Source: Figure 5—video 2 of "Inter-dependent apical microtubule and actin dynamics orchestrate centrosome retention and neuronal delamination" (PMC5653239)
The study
The authors use live imaging of cultured transverse slices of chick embryo spinal cord to study how newborn neurons detach from the ventricular (apical) surface of the neuroepithelium, and what the cytoskeleton does in this process.

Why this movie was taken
It is the drug-treated member of a set; a separate movie shows the DMSO vehicle control. Neural tubes were electroporated at stage HH10-12 and incubated for 18 hr before slicing. Nocodazole (8.5 µM), which depolymerises microtubules, was in the medium from the start of imaging. Both markers are green: GFP-GPI labels the cell membrane, and pCIG-Neurog2 gives nuclear GFP and drives neuronal differentiation. Cells chosen for study had a basally located nucleus and a long process contacting the ventricular surface. Single panel; maximum intensity projections of deconvolved images, acquired every 10 min; the printed clock runs from 0 to 240 min. No scale bar or apical/basal label is visible in the two frames seen.

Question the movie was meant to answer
How do the labelled cell and its process behave over 4 hr in nocodazole?

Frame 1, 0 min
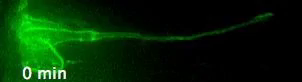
This newborn neuron in the chick spinal cord is still built like a neuroepithelial cell: its body lies deep in the tissue, and one long, thin process probably still anchors it at the ventricle. In other work, such processes are held at the ventricular surface by N-cadherin junctions tied to an actin ring, with the centrosome and primary cilium at the tip. A differentiating neuron constricts its process just behind the tip, sheds the tip (apical abscission) and withdraws the rest towards its body. Neurog2 pushes cells into this programme. Nocodazole tests whether these steps need microtubules, which normally stiffen the process and carry cargo along it.

At 0 min the process is intact: GFP-GPI traces its membrane without a break from the tapering cell-body region to a slightly thickened tip, with no obvious pinch. The crowded bright end is probably basal and the free tip apical, since the selected cells have basal nuclei. Several labelled membranes overlap there, including a short oblique process that may belong to a neighbour, and I cannot separate nuclear GFP from membrane GFP. The drug has only just been added, so this shape is essentially the starting state. Withdrawal, thinning or a detached tip would be the changes to watch for.

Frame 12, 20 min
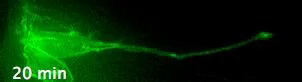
The neuron keeps its apical attachment, but its process no longer holds a steady shape. The tip stays at the same apicobasal level while the shaft behind it bends: a step-like kink near the cell body at 10 min has gone by 20 min, leaving a sharper bend at mid-length with a small GFP-GPI-rich swelling. The tip also slides sideways, but about half of that is shared by the body and so probably comes from movement of the slice. Holding its level while the shaft deforms supports anchorage at the ventricle, without proving it.

Losing microtubules could make the shaft easier to buckle, but the drug has been on for only 20 min, stable microtubules may still be present, and neighbouring cells pushing on the shaft could do the same. No microtubule marker is shown here.

The tip itself has gathered from a slender thickening into a compact, brighter bulb, probably through local accumulation or rounding of membrane. The shaft just behind it is thin but continuous, so neither abscission nor withdrawal has occurred. Nearer the body, the cell now tapers as a broad cone, perhaps because soma contents have shifted apically, though overlapping membranes make this uncertain.

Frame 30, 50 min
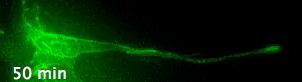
The neuron remains attached through the first 50 min in nocodazole, with no sign of withdrawal: its shaft is continuous and the body-to-tip span has not shortened. The terminal bulb persists but has lengthened slightly and moved sideways relative to the body, so the anchorage I inferred earlier is not rigidly fixed. The tip may be carried by shifting ventricular tissue, though slice drift could contribute.

The shaft keeps remodelling. Its sharp bend relaxes into a smooth curve by 30 min, then a gentler bend forms closer to the tip. A GFP-GPI-rich swelling now sits nearer the body and stretches along the shaft by 50 min, probably redistributed or folded membrane. A fine, straight process runs from it towards the tip at 30–40 min, but only a short spur is distinct at 50 min. This could be a transient side protrusion or an overlapping neighbour.

The body stays basal, its outline now clearer. Compliance after microtubule loss could explain the bending, but tissue movement could too.

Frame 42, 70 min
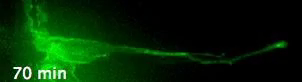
The neuron is still attached at 70 min. Its shaft is continuous and the tip bulb, now more compact, has not moved towards the body, so there is neither abscission nor withdrawal. The shaft does keep deforming: the smooth bow at 60 min becomes an angular step by 70 min, with a straight run up to the tip. That fits a tethered process that buckles easily. Microtubule loss could contribute, but the process of an undrugged neuron from the same study also bows and bends, so the bending alone is not a drug effect.

The fine side process reappears, reaching well towards the tip at 60 min and ending in a tiny bead, short of the bulb, at 70 min. It now forks from the apical end of the GFP-GPI-rich stretch. I earlier read that stretch as redistributed or folded membrane, but it may simply be two processes lying together. Whether the second belongs to this neuron or a neighbour is still unclear.

The body bulges on one side, and the bulge extends farther apically by 70 min, perhaps because soma contents are shifting or an overlapping cell is moving.

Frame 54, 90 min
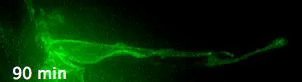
The neuron is still attached at 90 min, and what changes is the distribution of membrane and volume along it. The tip bulb holds its position, though it is dimmer and grainier, so GFP-GPI may be spreading out or moving out of focus. I see no clear break in the shaft, so there is still no abscission or withdrawal.

The angular step relaxes into a smooth curve by 80 min. By 90 min a broad, faint patch has formed at the bend, perhaps a flattened or swollen stretch of shaft. The fork with the fine side process shifts steadily towards the tip, which argues against a fixed branch point. The side process is now a short hooked fragment.

The soma becomes a clearly outlined, elongated spindle, and its wide part reaches farther apically while its basal end shifts slightly the same way. Soma contents are probably moving into the proximal process, which fits my earlier guess, though overlapping neighbours could contribute. Without the control, I cannot assign this to microtubule loss.

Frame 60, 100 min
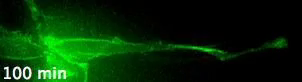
The neuron remains attached at 100 min, while its volume and membrane keep shifting towards the ventricle. The tip bulb has not retreated and looks slightly broader. The last stretch of shaft behind it is thinner, dimmer and beaded but still traceable, so I would not call this abscission.

The soma's scalloped waist has smoothed into a long, gradual cone, which supports the idea that its contents are moving into the proximal process. The brightest GFP-GPI stretch now lies just basal to the bend, where the broad faint patch has gone. The hooked fragment is no longer distinct, leaving only a faint sliver alongside the shaft. Two processes now lying together would explain both, though membrane folded at the bend is also possible.

Beyond the soma's basal end, a rounded, membrane-bounded profile has appeared within one interval. It may be a neighbour entering the imaged volume or a basal bulge, and I cannot tell whether it belongs to this neuron.

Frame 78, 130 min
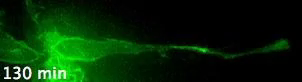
The neuron is still attached at 130 min, and the last stretch of its process has recovered from the beaded, faint state seen at 100 min. That stretch is now a smoother, more continuous strand, which argues against that thinning having been the start of abscission. The tip has spread from a compact bulb into a longer wedge that tapers back into the shaft and reaches slightly farther apically, so there is no withdrawal.

The GFP-GPI-rich stretch shortens, and its apical end shifts towards the soma by 130 min, leaving a bright bead well basal to the bend. Folded membrane may be sliding along the shaft, or a second process may be retracting alongside it. Small projections appear at the soma–process junction by 110 min; one remains at 130 min.

The soma is now a clearly outlined spindle, without a continued apical advance, which weakens the idea of steady transfer of its contents. The profile beyond its basal end narrows to a point with its own converging membranes, so it is probably a neighbour rather than a basal bulge.

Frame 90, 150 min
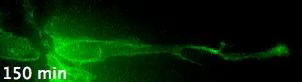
The neuron is still attached at 150 min, while its shaft puts out or exposes fine side projections. The small stub near the soma–process junction at 130 min sits farther apically by 140 min, and by 150 min a thin, oblique branch leaves the shaft there. A second, beaded projection stands beside the bright GFP-GPI bead. They resemble actin-based filopodia, which would not need microtubules, but neighbouring processes separating from the shaft could look the same.

The bead also moves towards the tip, so the basal shift I read earlier as possible retraction has reversed; membrane sliding back and forth along a tethered shaft fits better.

The tip wedge rounds up into a compact bulb without retreating, and the shaft behind it is thicker and continuous, again arguing against abscission.

In the soma, a rounded contour closes off an oval compartment, while the cytoplasm tapers far apically beyond it. The oval could enclose the nucleus, but GFP-GPI marks cell membrane and the oval does not clearly stand out as filled with nuclear GFP, so the outline of an overlapping cell is equally possible. A dark gap now separates the soma from the profile beyond its basal end, supporting that profile's identity as a separate cell. The gap continues along the line of membranes at the tissue's basal border, so that cell may even lie outside the neural tube.

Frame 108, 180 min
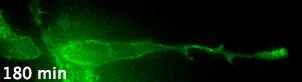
The neuron is still attached at 180 min, and its shaft is now protrusive along much of its length. The thin oblique branch shortens to a stub by 160 min, broadens into a triangular flap at 170 min and becomes a small hook. A spur behind the tip is present at 160–170 min and then lost, while another at mid-shaft grows into a fork by 180 min. Such rapid turnover at several sites favours short, probably actin-based protrusions of this cell over neighbouring processes peeling away, and would mean that protrusion does not require intact microtubules if the drug has removed them here.

The bright GFP-GPI bead disperses, and the step-like bend softens into a slope but has not gone. The tip enlarges, brightens and lengthens into a blunt-ended foot without retreating, consistent with an end-foot at the ventricle. It gains GFP-GPI signal while the soma does not, so membrane is probably collecting there. The shaft behind it is thin but continuous, so I see no abscission.

The soma's cone fills out apically by 180 min, partly reviving the idea that contents shift into the proximal process. The contour that closed the oval compartment is now faint and lies slightly farther apically, so whatever it bounds may have moved the same way.

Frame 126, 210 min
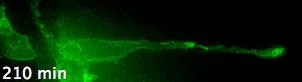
The neuron is still attached at 210 min, and its burst of protrusion has subsided. The mid-shaft fork and spurs seen at 180 min are nearly gone by 190 min, while GFP-GPI brightens along a stretch of shaft just basal to them. That stretch narrows into a single bead with a short oblique spur by 210 min. The projections have probably been resorbed, with their membrane gathering locally, and a bead forming again after the earlier one dispersed fits membrane that repeatedly pools and spreads along a tethered shaft.

The shaft straightens, and the end-foot rounds into a compact oval with only a marginal shift towards the body, too small to call withdrawal. The segment between them is fainter than the foot but continuous, and no fainter than it was at 180 min, so I see no abscission.

The soma's apical cone has drawn back, with a rounded shoulder at 200 min and a narrow neck beyond it by 210 min. The filling at 180 min was therefore transient, and soma contents probably move back and forth rather than steadily apically.

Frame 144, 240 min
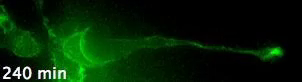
The neuron ends the four hours still attached: its process is thin but unbroken to the end-foot. It therefore neither abscises nor withdraws in nocodazole. That fits a need for microtubules in detachment, but one cell cannot show it: in other work on the chick neural tube, prospective neurons stay attached for up to 20 h after mitosis before retracting (PMC5945229), so this cell may simply not have been due to detach.

The distance from the tissue's basal edge to the tip has shortened by about a tenth since 0 min. The tip does not account for this, because it ends slightly apical to where it began; the soma and the basal border beside it have moved apically together. Tissue deformation in the slice is therefore as likely a cause as contraction of this cell.

The membrane bead and its spur disperse by 220 min as the straight shaft bows, another round of pooling and spreading. The end-foot compacts into a brighter bulb with a ragged margin, so GFP-GPI gathers there without a pinch behind it. The soma's cone fills apically again, consistent with contents moving back and forth.

A curved membrane sharpens across the basal soma by 240 min and runs into its lateral outline. It may be the soma's true basal end against another cell, so what I earlier took as the basal soma may have included a neighbour. The separate cell farther basally becomes rounder, possibly from losing microtubule support or changing its position in depth.

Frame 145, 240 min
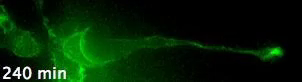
The neuron shows no further change, because this frame repeats the 240 min time point; the match says nothing about whether the cell has become stable. The end state stands: GFP-GPI still traces a thin, unbroken process from the soma's cone to the bright end-foot, with no detached tip and only modest shortening, from the basal side.

Over the four hours, this neuron therefore kept its probable ventricular attachment while its shaft bent, put out short projections and pooled membrane. In nocodazole, the cell surface evidently stays mobile, probably through actomyosin and pushing by neighbouring cells, yet this activity did not lead to abscission or withdrawal. That is compatible with detachment needing microtubules, but neither microtubule loss nor actin is visible here, and this cell might simply have detached later. Only comparison with DMSO-treated cells over more cells and a longer time can settle it.

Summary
Newborn spinal cord neurons stay tethered to the ventricle by a long apical process. In other work, actomyosin constriction behind the tip lets them abscise it and withdraw (PMC7892903). Here a neuron with a basal soma, labelled with GFP-GPI and Neurog2, spent 240 min in nocodazole without visibly doing either. Its process was slender and unbroken at 0 min and angular by 70 min. The tip became a bulb by 20 min, a wedge by 130 min, a blunt foot by 180 min and a bright, ragged bulb by 240 min, but never retreated far. GFP-GPI pooled and dispersed along the shaft, and short projections peaked around 150–180 min.

The soma also changed. Its tapering cone extended apically, with a small reversal around 200–210 min, so by 240 min the thin shaft was roughly half to two-thirds of its starting length. The distance from the tissue's basal edge to the tip fell by about a tenth. That shortening came from the basal side, where the tissue border moved with the soma, and not from tip retraction.

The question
The movie answers the descriptive question clearly for this cell: it keeps its process, and the tip neither separates nor withdraws over 4 hr. The frames at 0, 70, 130, 180 and 240 min show a traceable shaft and a tip held near the same level; thinning near 100 min had reversed by 130 min. The process is not inert, since it bends, beads and protrudes.

It only partly addresses the drug's role. The result is compatible with microtubules being needed for abscission or withdrawal. The companion DMSO cell does shed its tip and withdraw, but only from about 230–250 min, with the gap wide by 280 min. This movie ends at 240 min, so one cell cannot exclude delay or chance, and prospective neurons can stay attached for up to 20 h after mitosis (PMC5945229). The drug does appear active in this preparation: in a companion nocodazole movie a cell rounds up at the ventricle at about 50 min and is still round at 240 min, as expected for mitotic arrest, while a rounded cell in its DMSO control loses that shape within about 40 min. No marker shows microtubules, actin, junctions or the ventricular surface in this cell.

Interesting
1. The soma's wide part extends towards the tip (70, 130, 180, 240 min). Actomyosin could be pushing contents apically: it moves nuclei in zebrafish retinal neuroepithelium even without microtubules (PMC2791877), and microtubule loss activates RhoA through GEF-H1 in cancer cells (PMC7399486). Because the tissue's basal border moves too, slice deformation or weakened basal anchorage is another possibility. I am moderately sure of the shape change, less of its cause, because neighbours overlap. Nuclear and basal-process markers, with ROCK or myosin inhibition in nocodazole, would test it.

2. The shaft makes short-lived projections (clearest at 180 min). They are probably actin-based and may be independent of intact microtubules. I am fairly sure they belong to this cell, but not that the drug induces them: an undrugged neuron from the same study also bows, beads and carries short side twigs before it abscises. Imaging F-actin and tubulin with and without drug would tell.

3. The end-foot enlarges and concentrates GFP-GPI: from 160 min its bright area is about twice that at 50–130 min, although the soma does not brighten. It could be a contractile apical end that fails to complete abscission, or membrane trapped by failed transport. This is speculative. N-cadherin, myosin and centrosome markers, followed by drug washout, could distinguish these.

